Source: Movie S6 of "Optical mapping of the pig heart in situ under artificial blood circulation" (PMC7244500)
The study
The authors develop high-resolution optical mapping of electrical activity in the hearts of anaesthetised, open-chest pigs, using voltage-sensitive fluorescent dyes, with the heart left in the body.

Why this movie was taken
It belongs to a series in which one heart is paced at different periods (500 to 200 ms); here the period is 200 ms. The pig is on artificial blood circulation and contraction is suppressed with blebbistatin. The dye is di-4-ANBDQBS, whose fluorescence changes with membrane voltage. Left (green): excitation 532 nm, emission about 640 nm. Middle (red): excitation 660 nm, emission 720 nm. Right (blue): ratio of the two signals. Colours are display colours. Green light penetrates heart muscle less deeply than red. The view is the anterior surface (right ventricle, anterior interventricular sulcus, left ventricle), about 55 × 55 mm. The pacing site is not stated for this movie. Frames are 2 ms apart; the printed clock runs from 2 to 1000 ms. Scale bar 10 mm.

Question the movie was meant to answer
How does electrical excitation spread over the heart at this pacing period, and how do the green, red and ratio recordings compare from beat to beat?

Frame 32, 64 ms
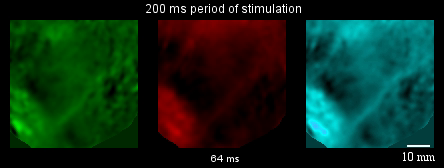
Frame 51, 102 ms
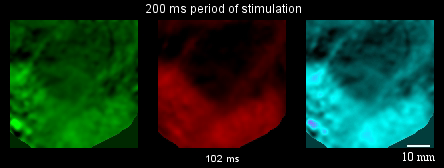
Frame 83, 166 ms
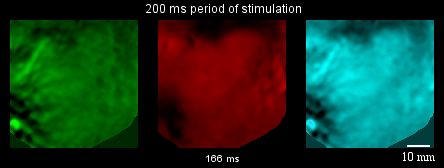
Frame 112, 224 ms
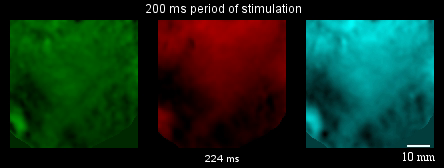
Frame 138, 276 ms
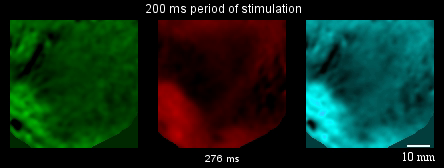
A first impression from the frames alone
A vessel-shaped streak reverses polarity, possibly reporting pulsing blood volume as well as motion. Frames: the narrow streak is bright at about 86-172, 542-606 and 942-1000 ms and dark at about 258-314 and 828-884 ms, with a dim line at about 338-400 and 742-800 ms. These windows fit the bright and dark halves of the 460 ms rhythm. The change is strong in green and ratio but weak in red. Established: haemoglobin absorbs 532 nm light much more strongly than 660 nm light. Inference: filling and emptying of a blood-perfused epicardial vessel could modulate the green recording selectively, so dividing the two signals would keep the change. The notes considered only motion. If this is right, the green recording contains an unintended map of coronary pulsation.

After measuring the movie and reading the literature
Flickering streak looks like an edge, not vessel
A streak in the upper right ventricle of a dye-stained pig heart flips between bright and dark about every 460 ms; it behaves more like a tissue edge that moves than like a filling blood vessel, while the coronary artery nearby shows its own weaker slow signal in both colours.

Two decisive tests could not be run. No raw fluorescence exists to track displacement, and there is no reflectance or coronary pressure record. Motion and pulsation are therefore inferences from spatial pattern.

What is seen is real. A 13 mm streak in the upper right ventricle swings between bright and dark at about 460 ms, independent of the 200 ms pacing. It agrees in sign with the reader's seven windows, the 'dim' ones being dark. It is strong in green and about four times weaker in red, which display gain does not explain. Green is partly clipped to zero.

The vessel reading of this streak is not supported. The streak is one half of a pair: the outer flank has opposite sign in green in 4 of 4 movies profiled, and in red in 3 of 4. The reader had named paired edges as the mark of motion. The dye-loading film S10, aligned by its arteries, shows no vessel there and a step from dark border to stained ventricle close by. The green:red ratio is unstable, 4.1 in S6 and 2.4 in S5. Against this account, S10 gradients explain only a third of the pattern and need a 7-9 pixel shift; the step sits about 2 mm from the streak at the alignment used; alignment varied and one of eight frames showed no step. The streak is nearly absent in S3. A moving border is the best account at about 70%.

The artery nearby carries its own slow signal. In S5 and S6, 2 of 5 pacing movies, a line along the anterior interventricular artery varies at 470-480 ms with one sign across its width in both colours. It matches the S10 arteries (r up to 0.71; left-right mirror 0.16; transposed control 0.59), so the same heart is likely but inferred. Against it: S4 green has no vessel peak, and in S6 phase drifts along the side branch, from -59 to +7 degrees in green, whereas S5 is uniform. The S6 red period is loose, 450-515 ms. The signal is not green-selective, 27 against 22 units in S5, so a haemoglobin mechanism is not shown.

The ratio keeps the change because red is inverted, so the displayed ratio adds the panels, and the colours were probably taken at different times (inference).

The source paper reports residual motion, worse in green, and vessel distortion, but in the text read not this rhythm. Figures S2 and S3, which show this experiment, could not be opened, nor could the 2019 pig ratiometry paper.

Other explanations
1. Blood-volume absorption in a vessel under the streak (about 15%). For: green about 4 times red in S6. Against: no vessel seen in S10, two-signed profile, and a green:red ratio that is neither vessel-specific nor stable: streak 4.1, 2.4, 1.8 and artery 3.9, 1.2, 1.5 in S6, S5, S2 (S2 poorly separated from pacing). Sequential recording could itself vary the ratio, so this is not a full refutation.
2. Voltage alternans (under 5% in S6): 400 ms fits far worse. In S5 the red streak alone does not exclude twice the pacing period (0.164 against 0.206).
3. Display or compression artefact (under 5%): fixed pixels in separate recordings.
4. Vein or fat border moving with the surface (the rest): would look like the main reading; not separable here.
Note: one camera, an emission filter wheel and green recorded 'additionally' imply the colours were taken at different times (inference). Green-red phase differs between streak (+47 degrees) and artery (-64 degrees) in S6.

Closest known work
Nearest opened: PMC7244500 (source): same recordings; reports residual motion stronger in green and vessel distortion. Left as new: the pacing-independent 460-480 ms rhythm and its two spatial forms, a two-signed edge and a one-signed artery line.
PMC7698624 (passages opened): review of pig in situ mapping; motion artefacts and limits of ratiometry, no vessel pulsation in passages read.
PMC10952556 (passages opened): motion artefact and ratiometry in contracting hearts, no vessel pulsation in passages read.
PMC3411684 (opened): rat in situ mapping; no match for vessel, haemoglobin or pulsation.
PMC6704389 (pig in vivo ratiometry, 2019): not available, unread, the main literature gap.
PMC5853087 (abstract only): camera plethysmography in surgery, on skin, no voltage dye.

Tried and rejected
Alternans as the rhythm in S6: rejected. Unequal display gain as the cause of weak red: rejected. Green-selective haemoglobin effect: not supported, since artery amplitudes in S5 are 27 (green) and 22 (red). Quantitative motion prediction from S10 gradients: weak, 32-34%. Artery reading in S4: no vessel peak in green (5.3 against 5.0 beside it). A check gave no output and was redone in checks.

